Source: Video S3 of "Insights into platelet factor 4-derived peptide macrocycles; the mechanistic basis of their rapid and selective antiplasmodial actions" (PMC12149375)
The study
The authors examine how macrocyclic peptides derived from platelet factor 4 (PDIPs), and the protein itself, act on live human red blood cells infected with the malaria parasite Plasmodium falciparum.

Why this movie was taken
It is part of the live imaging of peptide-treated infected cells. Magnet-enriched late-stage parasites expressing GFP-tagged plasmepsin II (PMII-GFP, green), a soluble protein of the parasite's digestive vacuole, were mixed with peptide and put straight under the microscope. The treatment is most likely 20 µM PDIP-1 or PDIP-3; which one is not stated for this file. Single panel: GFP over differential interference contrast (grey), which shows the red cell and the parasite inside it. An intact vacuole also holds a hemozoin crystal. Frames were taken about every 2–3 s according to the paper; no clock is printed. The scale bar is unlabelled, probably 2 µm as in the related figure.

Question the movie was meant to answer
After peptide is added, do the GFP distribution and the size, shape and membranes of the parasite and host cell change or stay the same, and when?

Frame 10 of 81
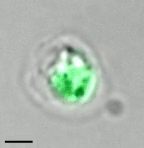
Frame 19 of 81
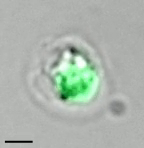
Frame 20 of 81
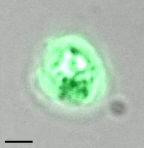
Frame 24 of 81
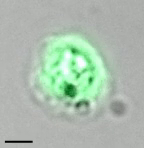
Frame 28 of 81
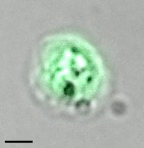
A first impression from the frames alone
Vacuole fails in two steps: PMII-GFP leaves first, then the crystals are gathered into a still clump one interval later. In frame 20 PMII-GFP already fills the larger body, yet hemozoin is still spread as a mesh over about 2 µm and a pale curved edge at the old vacuole margin is still visible. By frame 21 that edge is gone and most hemozoin is one clump about 0.9 µm wide that no longer tumbles. A wide tear would be expected to scatter crystals into the cytosol. Gathering them suggests that the membrane first became permeable to protein and then shrank around crystals too large to pass, like a porous bag losing its fluid. Loss of the chemistry that drives the crystals could explain the arrest but not the compaction. Crystals aggregating once acid and lumen are lost is an alternative that needs no membrane.

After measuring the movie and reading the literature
Malaria pigment clumps and stops after vacuole leaks
In one peptide-treated malaria parasite (1 of 2 treated cells filmed), the tagged protein had spread out of the digestive vacuole in a picture where the pigment still looked normal, and one picture later the pigment covered half the area and lay nearly still; because much else in the cell changed in that same step and the order of the two exposures is unknown, a vacuole shrinking like a porous bag is not shown.

Two tests this claim needs could not decide it. There is no vacuole membrane marker, and the exposure order of GFP and DIC in this file could not be measured: whole-cell jitter gave no asymmetry beyond its null in 3 of 3 windows. A third, whether pigment is truly gathered, came out against the claim: the share of dark area in the largest piece falls from 0.99 to 0.84 across the step, and from 0.92 to 0.67 on average.

What is seen, in one cell, is still striking. Hemozoin rearranges from frame to frame inside a GFP-filled vacuole. At frame 20 GFP fills the larger parasite body; its footprint rises from 1099 to 2955 px. The DIC of that frame still shows a broad pigment mesh and a pale vacuole edge. At frame 21 the edge is gone and the main pigment body is about 1.1 x 0.9 um. Dark area drops from 345 to 155 px; the largest fall at any other step is 68. Motion nearly stops. Focus is steady. The strictest threshold does not separate before from after, and 37% of integrated darkness leaves view.

The change is not limited to the vacuole. In the same interval the lower cell margin is reorganised (correlation 0.36 with the previous frame) and blebs appear. The paper cites this movie for parasite swelling soon after vacuole destruction. Loss of the vacuole within a general remodelling, crystals settling in its place, fits better than a porous bag tightening round them; neither mechanism is tested.

Is the delay real? In untreated Video S1, GFP resembles the previous DIC frame (0.33) more than the next (0.03), so GFP was probably exposed first there. Carried over, that would make the delay genuine; otherwise one event between two exposures explains frame 20. I give the order about 55%.

In Video S2, the only other treated cell, GFP leaks over several frames while pigment area barely changes (303 to 291 px) and the margin changes only slightly. That pigment was already compact, so the test is weak, but the count stands at 1 of 2 treated cells, and 0 of 1 untreated.

The paper reports GFP release and swelling but not clumping or arrest in the text, Figs 4-6 and supplement text examined. The nearest reviews describe vacuole permeabilization and loss of crystal order after chloroquine. What remains new is a single-cell, one-interval observation: a lead, not a mechanism.

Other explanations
1. Sequential exposure, about 40%, bearing on the two-step order only (compatible with the explanation above). If DIC is exposed before GFP and the vacuole failed in between, one event would look like two. For: all DIC features at frame 20 are pre-event. Against: GFP leads DIC in Video S1. Not excluded: order test in this movie fell inside its null in 3 of 3 windows; an earlier version disagreed between axes, one hinting at DIC first.
2. Porous bag shrinking round crystals (first reader), about 10%. For: GFP out while the edge persists, if the order is real; then edge lost and pigment area halved. Against: pigment becomes more, not less, divided; margins change in the same interval; S2 leaks protein (cytosol 2, 27, 37, 42, 43, 45 units) with pigment nearly unchanged, a weak test as that pigment was already compact; no bag is seen.
3. Aggregation and arrest from loss of acid, lumen or driving chemistry, about 20%. For: motion stops; in S2 registered pigment change falls from about 9 to 4-5 units after leakage, though gradually and with an alternate-frame shake. Against: does not itself explain lost edge and blebs.
4. Focus change, about 2%: debris constant.
5. Chance compact view while tumbling, about 1%: post range lies outside pre range for 34 frames.

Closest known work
PMC12149375 (source, opened): NEAREST. Same GFP release and prompt secondary change in the parasite. Left as new: in 1 cell, pigment area halves and motion nearly stops within one frame interval of GFP appearing outside; the order at that step is provisional.
PMC8794586 (opened): review saying chloroquine gives loss of ordered hemozoin crystals and/or permeabilization or complete loss of the vacuole membrane (citing Ch'ng 2011). Same kinds of outcome; different agent and no seconds-scale live sequence.
PMC5354557 (opened): chloroquine permeabilizes the vacuole over hours; no crystal rearrangement in the passages read.
PMC10974218 (opened): vacuole review; nothing on crystal collapse in passages found.
PMC3219093 (Ch'ng 2011): not in the open collection. Original PF4/PDIP lysis papers did not surface and were not read.

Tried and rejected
Crystal shadow in frame 20 GFP, to date that exposure: saturated, inconclusive. Centroid-lag order test: S1 lags -1 and 0 both fit, weakly favouring GFP first; S2 and main uninformative. Raw per-pixel test in S1: negative, uninformative values. High-passed version in the vacuole mask: GFP leads, with synthetic mixtures recovering expected lags. Jitter as clock in this movie: axes disagree; refined version null in 3 of 3 windows. Threshold sweep: shrinkage holds at 75-120, not at 60. Gathering test (share in the largest piece) came out against the claim. Same margin test on S2: its host-cell change is detected (0.84), its leakage gives only a slight dip. Focus and chance tumbling rejected. Nine searches gave no hemozoin compaction after leakage; open titles and abstracts only. Cannot be run here: vacuole membrane marker, pH, unmerged channels with timestamps.

